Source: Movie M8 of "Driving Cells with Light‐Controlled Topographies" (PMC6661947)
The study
The authors grow cells on arrays of light-responsive azopolymer micropillars (4 µm square, 1.3 µm tall). Polarized 532 nm laser light projected through the microscope elongates the pillars along the local polarization direction. They study how cells behave on the reshaped surface.

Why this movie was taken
It is one of a set of long time-lapses of MDA-MB-231 human breast cancer cells. Cells were seeded on undeformed pillars and left to adhere; a region was then deformed with a hyperbolic, azimuthal or linear profile, and filming began about 24 h later. Here the elongation direction varies from place to place, so the profile is probably hyperbolic or azimuthal; which one is not certain. Surrounding undeformed pillars are also in view. Green: most likely nuclei, labelled by a virally delivered fluorescent protein. Red: pillars (autofluorescence). Single panel; printed clock 0 to 70.84 h, 309 frames, roughly 14 min apart if evenly spaced. Scale bar 50 µm.

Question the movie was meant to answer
How do the cells move over about three days on deformed and undeformed pillars, and does their movement bear any relation to the local pillar direction?

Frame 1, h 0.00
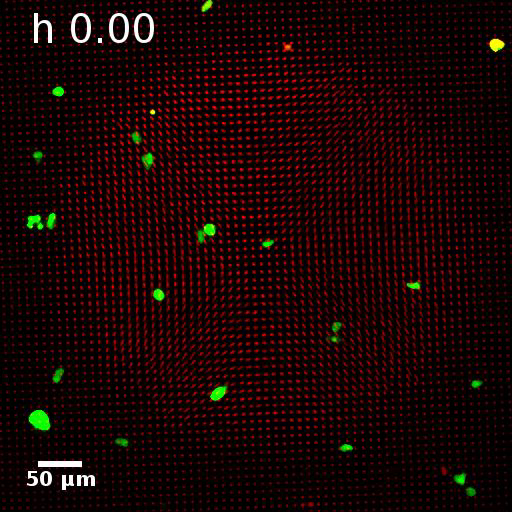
Isolated MDA-MB-231 breast cancer cells sit on a micropillar bed whose shape sets where they can grip. These mesenchymal-like cells usually crawl alone: actin pushes out a protrusion, integrin adhesions anchor it, and myosin contraction pulls the body and nucleus forward. In other systems, ridges and elongated features bias this cycle by confining adhesions and stress fibres along one axis, which is called contact guidance. Here that axis changes from place to place, so the experiment asks whether a cell's path turns with the local pillars, with the undeformed surround as an internal comparison.

The cells have had about a day on the reshaped surface, so this is not a naive starting state. Roughly twenty labelled nuclei are scattered across both regions, sparse enough for mostly independent movement. The pillars run tangentially at the top, bottom and sides of the patch but radially on the diagonals, which fits a hyperbolic profile. Orientation is mixed: one nucleus near the lower edge lies along its slanted pillars, while a small angular labelled object at the right, either a nucleus or debris, lies across them. Two round, bright nuclei inside the patch may belong to poorly spread or pre-division cells. A very large nucleus at the left suggests polyploidy, and a lobed cluster there may be touching nuclei or one abnormal nucleus. Cell bodies are unlabelled, so protrusions and adhesions must be inferred.

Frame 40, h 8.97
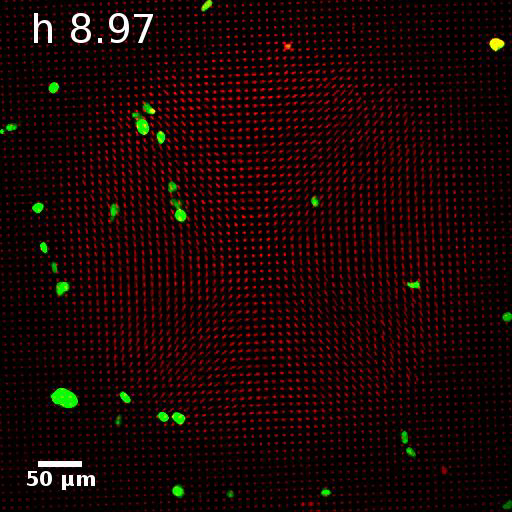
The breast cancer cells are crawling actively, and some paths inside the patch run with the local pillars. One round nucleus probably climbs the left flank, parallel to its pillars, then bends into the upper-left slant, covering nearly 200 µm; close neighbours make its identity uncertain. Another descends the lower-left slant at roughly 40 µm/h after 6 h. Elongated tops may confine adhesions and bias traction along this axis, but these are selected examples, and random persistence could produce similar paths.

The cell first aligned near the lower edge drifts down its slant, then its nucleus becomes heart-shaped at 7.36 h and gives way to two adjacent nuclei, most likely a division. The giant nucleus stays intact and loops slowly on the surround, so likely polyploidy has not stopped movement.

The two round nuclei prove motile, so they are not in arrested or detached cells. The lobed cluster resolves into separating oval nuclei, which favours several touching cells. The cross-lying object has neither moved nor changed shape, unlike any crawling cell, so it is probably debris or a dead remnant.

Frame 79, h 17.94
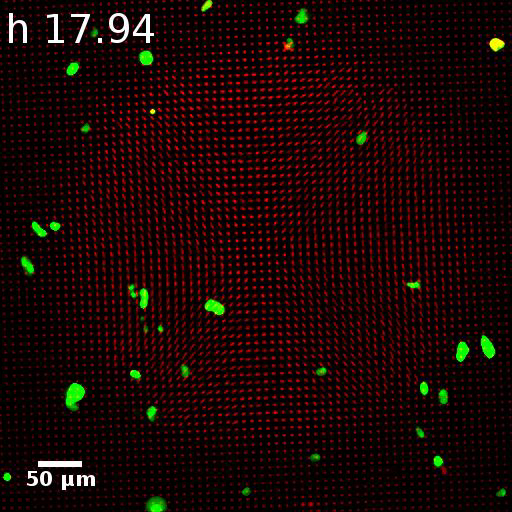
Two tracks now show the breast cancer cells reversing along the local pillar axis, as contact guidance predicts: pillars set an axis, while actin polarity picks the end that leads. On the lower-left flank, a cell probably travels about 70 µm up the steep pillars by 13.34 h, then backs some 45 µm down nearly the same line. Another moves up the right flank from 11.96 to 14.95 h and backs down by 16.56 h.

That right-flank cell then divides. Its nucleus condenses into a narrow plate at 17.25 h and separates into two compact bodies about 17 µm apart at 17.48 h. By 17.94 h the pair has gone from this spot, perhaps because rounded mitotic cells hold on weakly. On the left flank a dim nucleus likewise rounds up and flattens into a plate by 17.48 h, and small bodies nearby at 17.94 h are more likely its daughters than apoptotic fragments.

A third cell lingers near the patch centre until about 15 h, then runs roughly 100 µm into the upper-right slant, its nucleus tilted with the pillars. Yet a cell on the undeformed surround also probably keeps a steady downward course, so persistence alone can mimic guidance. The giant nucleus grows lobed but neither divides nor travels far, fitting polyploidy.

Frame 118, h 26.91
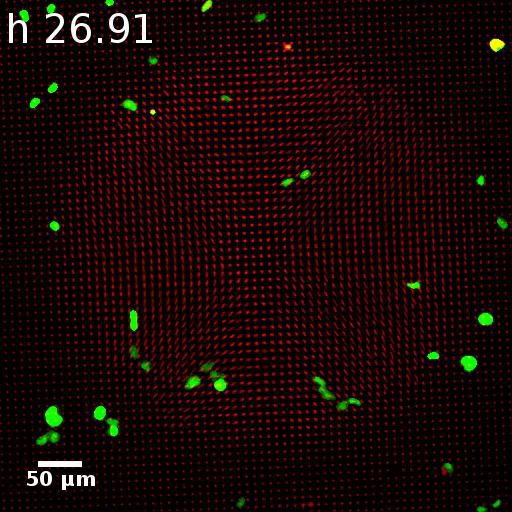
The left-flank cells give the clearest bidirectional contact guidance so far. A bright, elongated nucleus, or two abutting ones, descends roughly 60 µm along the steep pillars by 20.93 h, lies back near its starting height by about 24 h and descends again, with little sideways drift. Dimmer nuclei join the same file from about 21 h, so which cell moves is not always certain. The pillars probably confine adhesions to this axis while front-rear polarity flips. One of the small bodies seen earlier grows into an oval nucleus and climbs about 100 µm on the inner flank by 20.93 h, as expected of a daughter cell.

On the upper-right slant, a cell moves outward until 22.54 h, rounds up by 23.69 h and becomes two touching bodies at 23.92 h, most likely a division. One 14-min step later a similar pair lies about 135 µm inward along that axis, too fast for crawling, so the identity is uncertain, or weakly attached daughters were displaced. By 26.91 h the two nuclei are tilted with the pillars. Nuclei also gather in both lower slants, where cell-cell contact may contribute to their grouping.

On undeformed pillars, a nucleus probably becomes a close pair by 19.32 h and descends nearly 200 µm, either as daughters or a binucleate cell. Elongated pillars are therefore not required for straight travel.

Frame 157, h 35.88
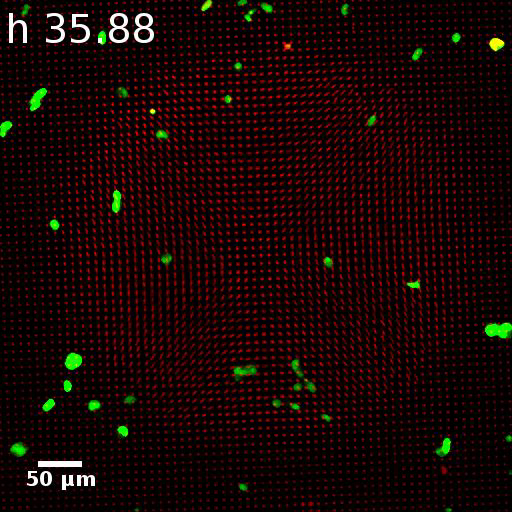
The left-flank cells still shuttle along one axis, now over longer runs. The bright, waisted nucleus, which may be two abutting ones, descends about 30 µm by 28.52 h, reverses and climbs roughly 165 µm. It nearly stalls from 32.89 to 34.50 h, then covers some 80 µm in 1.4 h, veering slightly left as the pillars begin to tilt. Probably the pillars constrain adhesions while actomyosin polarity stalls and re-forms.

On the inner flank, probably one dimmer cell makes the longest bidirectional trip. It climbs about 200 µm by 30.59 h, descends about 180 µm by 34.50 h and climbs again by 35.88 h, all within a strip about 25 µm wide. On the upper-right slant, the paired cells part along the pillar axis, come together again farther out by 30.59 h, then part once more: one stays in the outer slant, while the other returns inward and runs down the right flank as its pillars turn steep. Close neighbours there make later identities uncertain.

On the undeformed surround, an oval nucleus becomes a thinly linked pair at 32.89 h and two separate nuclei by 35.88 h, probably a division. The giant nucleus creeps about 70 µm, undivided.

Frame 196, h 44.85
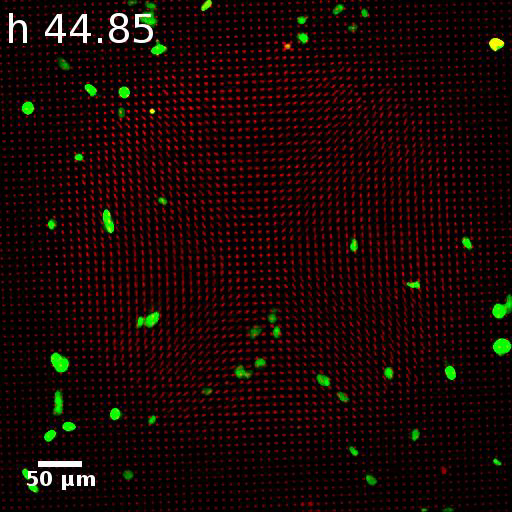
The left-flank cells still use the pillar axis in both directions, moving in file as at least two cells. The waisted body is two separated nuclei by 40.48 h, and by 43.24 h three line up along the pillars with a fourth well above. Shared adhesion tracks or cell-cell contact could keep them together. The group climbs about 40 µm by 38.87 h, then drifts back down.

On the other side, a nucleus probably leaves the upper-right slant and descends some 155 µm by 40.48 h, its course steepening as the pillars turn vertical. By 42.78 h it lies end to end with a neighbour that climbed to it from the lower-right slant, so the close pair tilted there at 43.24 h is two cells that met, not daughters. Between 41.40 and 42.09 h a bright, bar-shaped body appears beside them, changes place and orientation at every step and then vanishes, perhaps a loosely attached mitotic cell.

The giant nucleus folds into a horseshoe at 38.87 h, then rounds up again without dividing, so it deforms reversibly, probably under cytoskeletal force.

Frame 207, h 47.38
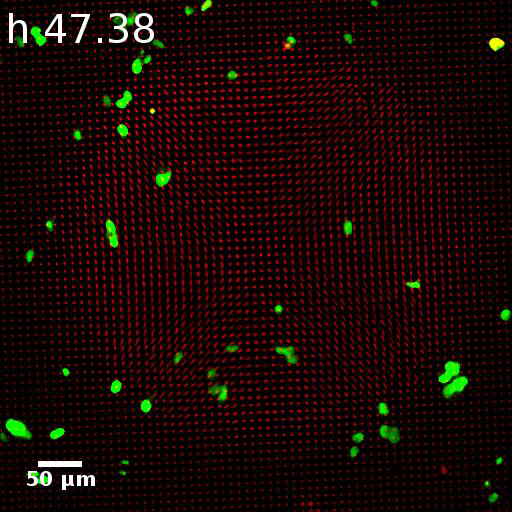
The lower-left slant gives another clear case of opposite polarity on one pillar axis. Two touching cells part: the one with the larger nucleus climbs about 160 µm through the steep left flank, fastest at the end, while its smaller neighbour backs down the slant and out onto undeformed pillars, where it turns sideways and then slows. Contact repulsion could have set their polarities, though neighbours with independently polarized actin would look the same. The climber keeps nearly straight where the pillars begin to tilt, so persistence probably contributes too.

The left-flank pair barely drifts. On the surround, probably the giant nucleus folds again and moves roughly 90 µm, mostly between 45.31 and 45.77 h, so even this likely polyploid cell can move in a burst.

Near the patch's right edge, bright nuclei converge into a tight group by 47.38 h. Their arrival from separate positions favours cells gathering, probably through cell-cell contact, over division.

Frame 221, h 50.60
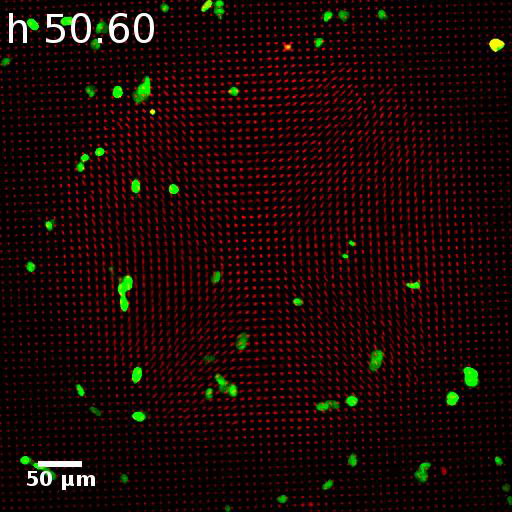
Two bodies on the left flank close head-on along one pillar axis and then stay together. A cell climbs about 95 µm from the lower-left slant while the flank pair moves down some 40 µm by 48.99 h; by 50.14 h their nuclei form one chain along the pillars. This weakens contact repulsion as the general rule, though contact has lasted only briefly.

The upper-left slant again carries opposite polarities. One nucleus climbs out quickly; another descends about 60 µm by 48.53 h and then stalls; a third later leaves the group there, heading inward.

Right of centre, a cell divides. Its nucleus flattens into a narrow plate lying mostly across the steep pillars by 50.37 h and splits into two compact bodies about 17 µm apart, roughly along the pillars, at 50.60 h. In other cells, adhesion geometry during interphase orients the spindle [PMC4910015], and aligned adhesions could do so here, but one case cannot show it.

The giant nucleus disappears after 49.22 h, probably leaving the nearby edge. The right-edge group loosens into two nuclei, so some of its lobes may be parts of one nucleus.

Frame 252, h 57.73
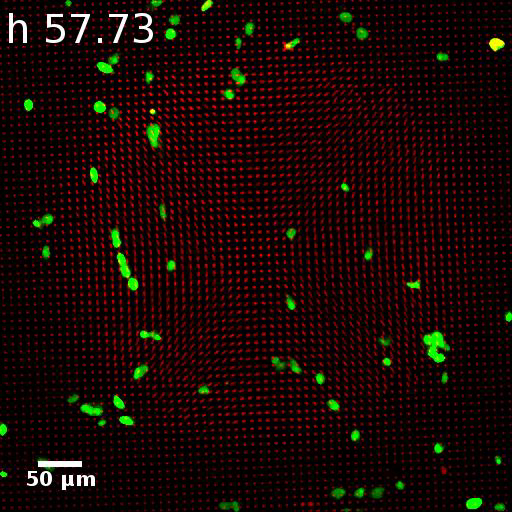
On the right flank, the breast cancer cells divide and then migrate along the local pillar axis. The two compact daughters swing into line with the steep pillars by 51.06 h, overlap by about 51.75 h and probably reappear as separate, rounder nuclei by 52.21 h. A second cell climbing from the lower right rounds up, flattens into a plate lying across the pillars at 51.29 to 51.52 h, and by 51.75 h splits into two bodies about 18 µm apart along them. Steep pillars may therefore orient division as well as crawling, though the cases are few.

A large nucleus passing these daughters is a separate cell: it climbs about 220 µm from the lower-right slant by 55.43 h, its course leaning outward as the pillars tilt, then returns roughly 115 µm by 56.81 h. This fits polarity reversal under contact guidance.

On the left flank the joined cells spread apart, and by 57.73 h four nuclei again form a tight file along the pillars. MDA-MB-231 cells are known to have little E-cadherin, and adding it makes them aggregate more [PMC2656544], so shared tracks may organize this file more than stable junctions.

At the right edge, a bright two-lobed nucleus or pair becomes a many-lobed cluster by 57.73 h and drifts inward, either gathering cells or an abnormal nucleus.

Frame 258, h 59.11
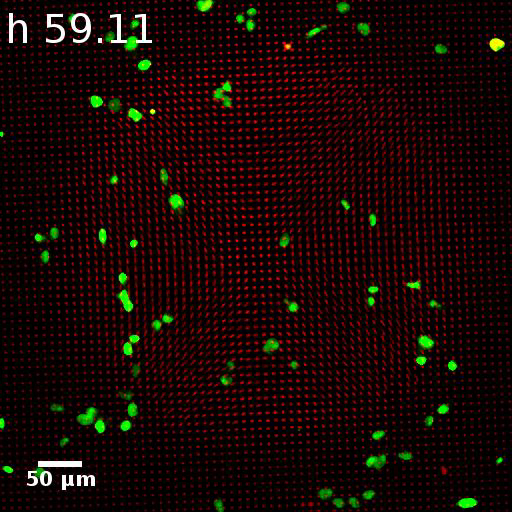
The two cells on the upper-left slant swap places along the same pillar direction, so meeting another cell need not reverse polarity. A large, lobed nucleus descends about 80 µm while a dimmer, slender one waits below. Between 58.42 and 58.88 h they pass closely, and the slender one jumps nearly 40 µm up the slant. The larger then slows without turning back. Their different size and brightness make this exchange easy to follow. Neighbouring pillar rows probably offer parallel adhesion tracks, although an encounter may have triggered the waiting cell.

On the left flank the file breaks up in both directions along the axis: a nucleus probably from its upper end climbs some 60 µm while the lower pair drifts down. Another drops about 40 µm in one 14-min step, slows, then stalls beside the file. Such loose, reversible grouping fits weak cell-cell adhesion.

The right-edge cluster resolves into separate nuclei from 58.19 h, so temporary gathering now looks likelier than one abnormal nucleus.

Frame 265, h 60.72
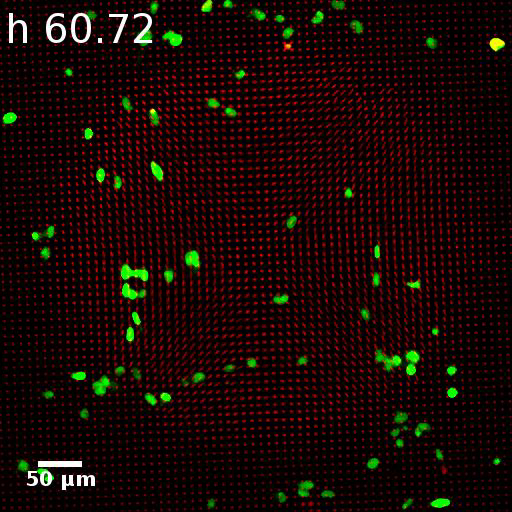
The slender cell on the upper-left slant now passes a second neighbour, strengthening the case that meeting another cell need not reverse polarity. It climbs about 65 µm while a brighter cell enters the slant, moving the opposite way; they exchange places between 59.80 and 60.26 h. The incoming nucleus ends spindle-shaped along the pillars, probably because aligned actomyosin squeezes it from the sides.

The large lobed nucleus that had slowed resumes its descent, covering roughly 70 µm by 60.26 h. Its course steepens as the pillars turn vertical, then it stalls and backs up slightly, as contact guidance predicts.

On the left flank, the file widens into a ring-like cluster as smaller nuclei join from the side, so shared pillar tracks alone no longer explain the grouping; transient cell-cell contact probably contributes. Nearby, one cell climbs some 60 µm while another descends into the cluster. Right-flank cells also descend to meet bright neighbours on the lower-right slant.

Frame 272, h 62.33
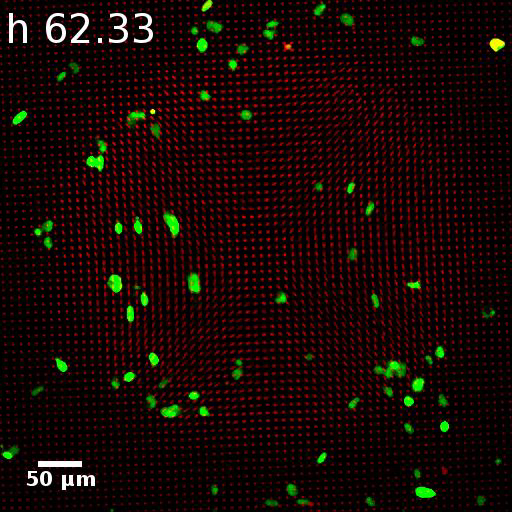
The left-flank cluster comes apart mainly along the pillar axis, so its cell-cell contacts were short-lived, as weak adhesion would predict. It is still tight at 61.18 h. Two neighbouring cells then climb side by side for roughly 35 µm and stall by 62.10 h, while another leaves after 61.64 h and descends about 45 µm. A large nucleus stays behind. Opposite polarities arising from one group support pillars setting an axis rather than a direction.

Guidance is incomplete, though: of two cells moving down below the cluster, one follows the tilt of the lower-left slant, but the other veers slightly across it.

On the inner left flank, the spindle-shaped nucleus descends about 60 µm toward a dimmer one climbing to meet it. By 62.33 h the dimmer nucleus is no longer separate, probably overlapped. On the upper-left slant, bright nuclei also converge head-on, so gathering resumes elsewhere. A right-flank cell climbs about 50 µm.

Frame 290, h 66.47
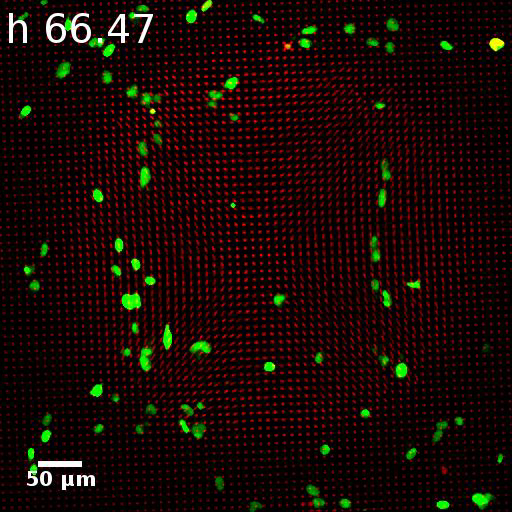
The breast cancer cells on both flanks now string out along the steep pillars, where guidance looks strongest. On the right flank, the lower-right group thins out after 63.71 h and two cells probably climb about 65 µm between 65.09 and 66.47 h; by then six or more nuclei form a narrow file along the pillars. Mixing with cells from above leaves identities uncertain.

On the inner left flank, a spindle-shaped nucleus descends about 130 µm with almost no sideways drift, fastest before 63.71 h. Its thin tail points backward, probably drawn out by aligned actomyosin and rear tension. The large nucleus ahead bends onto the lower-left slant, tilts with it, then curls into a crescent, so it deforms easily as the axis turns.

Nearby, two cells descend side by side for roughly 60 µm by 64.40 h, while a compact cluster below then climbs about 50 µm, again opposite polarities. A nucleus near the patch centre hardly moves, so motility varies between cells.

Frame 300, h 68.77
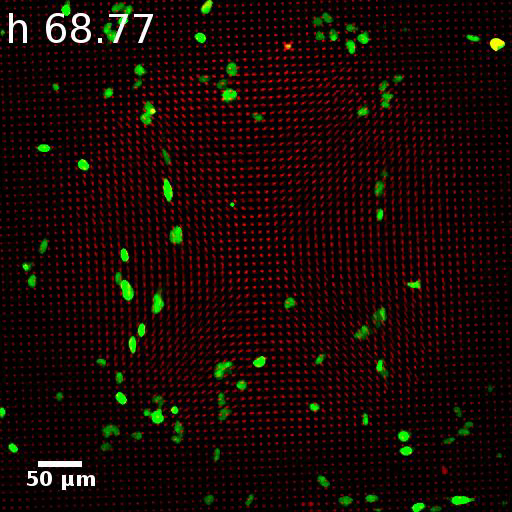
The spindle-shaped cell on the inner left flank reverses polarity along the same pillar axis it had just descended. It climbs nearly 170 µm with almost no sideways drift, covering about 65 µm in the first half hour and then slowing steadily. It meets a large cell coming down, and their nuclei lie side by side at 68.08 h before separating. The bright spindle comes out above, which favours passing, though contact repulsion would leave nuclei in similar positions. Its persistent narrow shape fits squeezing by aligned actomyosin.

Nearby, the lobed cluster climbs about 65 µm, mostly between 67.62 and 68.08 h, while the wide group above it redistributes into an axial file. The crescent nucleus on the lower-left slant probably straightens along the pillars, then becomes lobed, so its shape again changes reversibly.

The right-flank file breaks up: several nuclei remain high, while two lower ones spread sideways, apparently across the slant, so guidance is again incomplete.

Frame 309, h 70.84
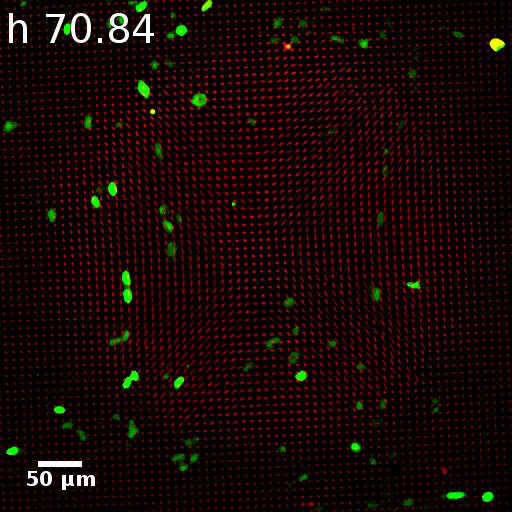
The spindle cell's path now bends with its pillars, the turning guidance predicts. It pauses, then climbs about 115 µm from the inner left flank into the upper-left slant, shifting leftward as its nucleus tilts with the pillars. It overlaps a dim neighbour at 69.46 h and emerges above it, probably passing again. Two followers climb at the same time.

On the left flank the cluster unfolds into an axial file by 69.92 h. Its lower pair later descends about 45 µm, tilting with the lower-left slant, where another nucleus climbs inward about 45 µm and lengthens along the pillars. Near the top, a nucleus travels about 35 µm along nearly horizontal pillars and ends ring-shaped, either one perforated nucleus or clustered lobes.

Nuclear signals weaken over much of the field after 69.23 h, which limits tracking, especially on the right. The cross-lying object keeps its outline and brightness even then, as it has throughout, so it is probably debris or a dead remnant rather than a living, arrested cell. Overall, deformed pillars bias migration along a local, reversible axis, though straight runs and gathering off the patch show that persistence and cell contact contribute too.

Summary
MDA-MB-231 cells crawl by actin protrusion, integrin adhesion and myosin contraction. Elongated pillars probably confine adhesions, setting an axis while cell polarity chooses which end leads. The pillar pattern fits a hyperbolic profile, running tangentially at top, bottom and sides and radially on the diagonals.

About twenty scattered nuclei were present at 0 h. By 8.97 h some paths followed the local pillars, and from 13 h cells on the steep flanks reversed along nearly the same line. Divisions, clearest near 17.5, 50.6 and 51.7 h and probable near 7.4, 23.9 and 32.9 h, together with cells entering the view, raised the nuclear count roughly threefold by 62.33 h.

As density rose, encounters became common. Cells formed an axial chain at 50.60 h, passed each other from 58.4 to 60.3 h, and a left-flank cluster dispersed by 62.33 h. From 62.3 to 70.84 h a spindle-shaped nucleus descended the inner left flank, reversed, and climbed into the upper-left slant, bending with the pillars.

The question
The movie answers it fairly clearly for movement over about an hour. Across automatically tracked nuclei, about 74% of 55-min displacements longer than 8 µm on deformed pillars lay within 30° of the local pillar axis, against 33% expected by chance. On undeformed pillars 33% lay within 30° of the same pattern extended outward, so no relation was detected. The bias was strongest on the steep flanks (83%) and weaker on the slants (57 to 65%), where paths still followed the local tilt rather than its mirror image. Elongated nuclei were aligned too.

Reversals were about as frequent on deformed as on undeformed pillars (23% and 20% of turns), but sideways turns were rarer (24% and 39%). Pillars therefore seem mainly to suppress sideways turning and leave the choice of end open. Typical speeds were similar, about 20 and 17 µm/h. The clearest single cases are a dim inner-flank cell (about 27 to 35.88 h) and the spindle cell.

Guidance was incomplete: some cells crossed the tilt (62.33, 68.77 h), and on undeformed pillars cells also travelled nearly 200 µm (by 26.91 h). Track identities break when cells meet, this is one field, and actin and adhesions were unlabelled.

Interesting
1. Meeting another cell need not reverse polarity. Cells exchanged places at 58.42 to 58.88 h and 59.80 to 60.26 h. Parallel pillar rows may offer separate tracks, or contact repulsion may be weak. I am fairly confident of the passing, not its cause. Membrane labelling and scoring encounters on deformed versus flat areas would test this.

2. Steep pillars may orient division. Two nuclei formed plates mostly across the pillars and split roughly along them at 50.37 to 50.60 h and 51.29 to 51.75 h; dividing pairs near 17.9 and 24.15 h also seemed to shift abruptly, perhaps because rounded cells hold weakly. The divisions are clear, the orientation rule is a guess from two cases; spindle angles of many cells in both regions, with a membrane label, would test it.

3. Cells gathered into files and clusters that later dispersed (44.85 to 62.33 h, again by 69.92 h), and nuclei deformed reversibly (the giant nucleus at 38.87 h, a crescent by 68.77 h). Shared tracks, brief adhesion and soft nuclei under actomyosin force could explain these; confidence is moderate, because lobed nuclei can resemble groups. Junction markers, cadherin perturbation, lamin A overexpression and myosin inhibition would separate the causes.

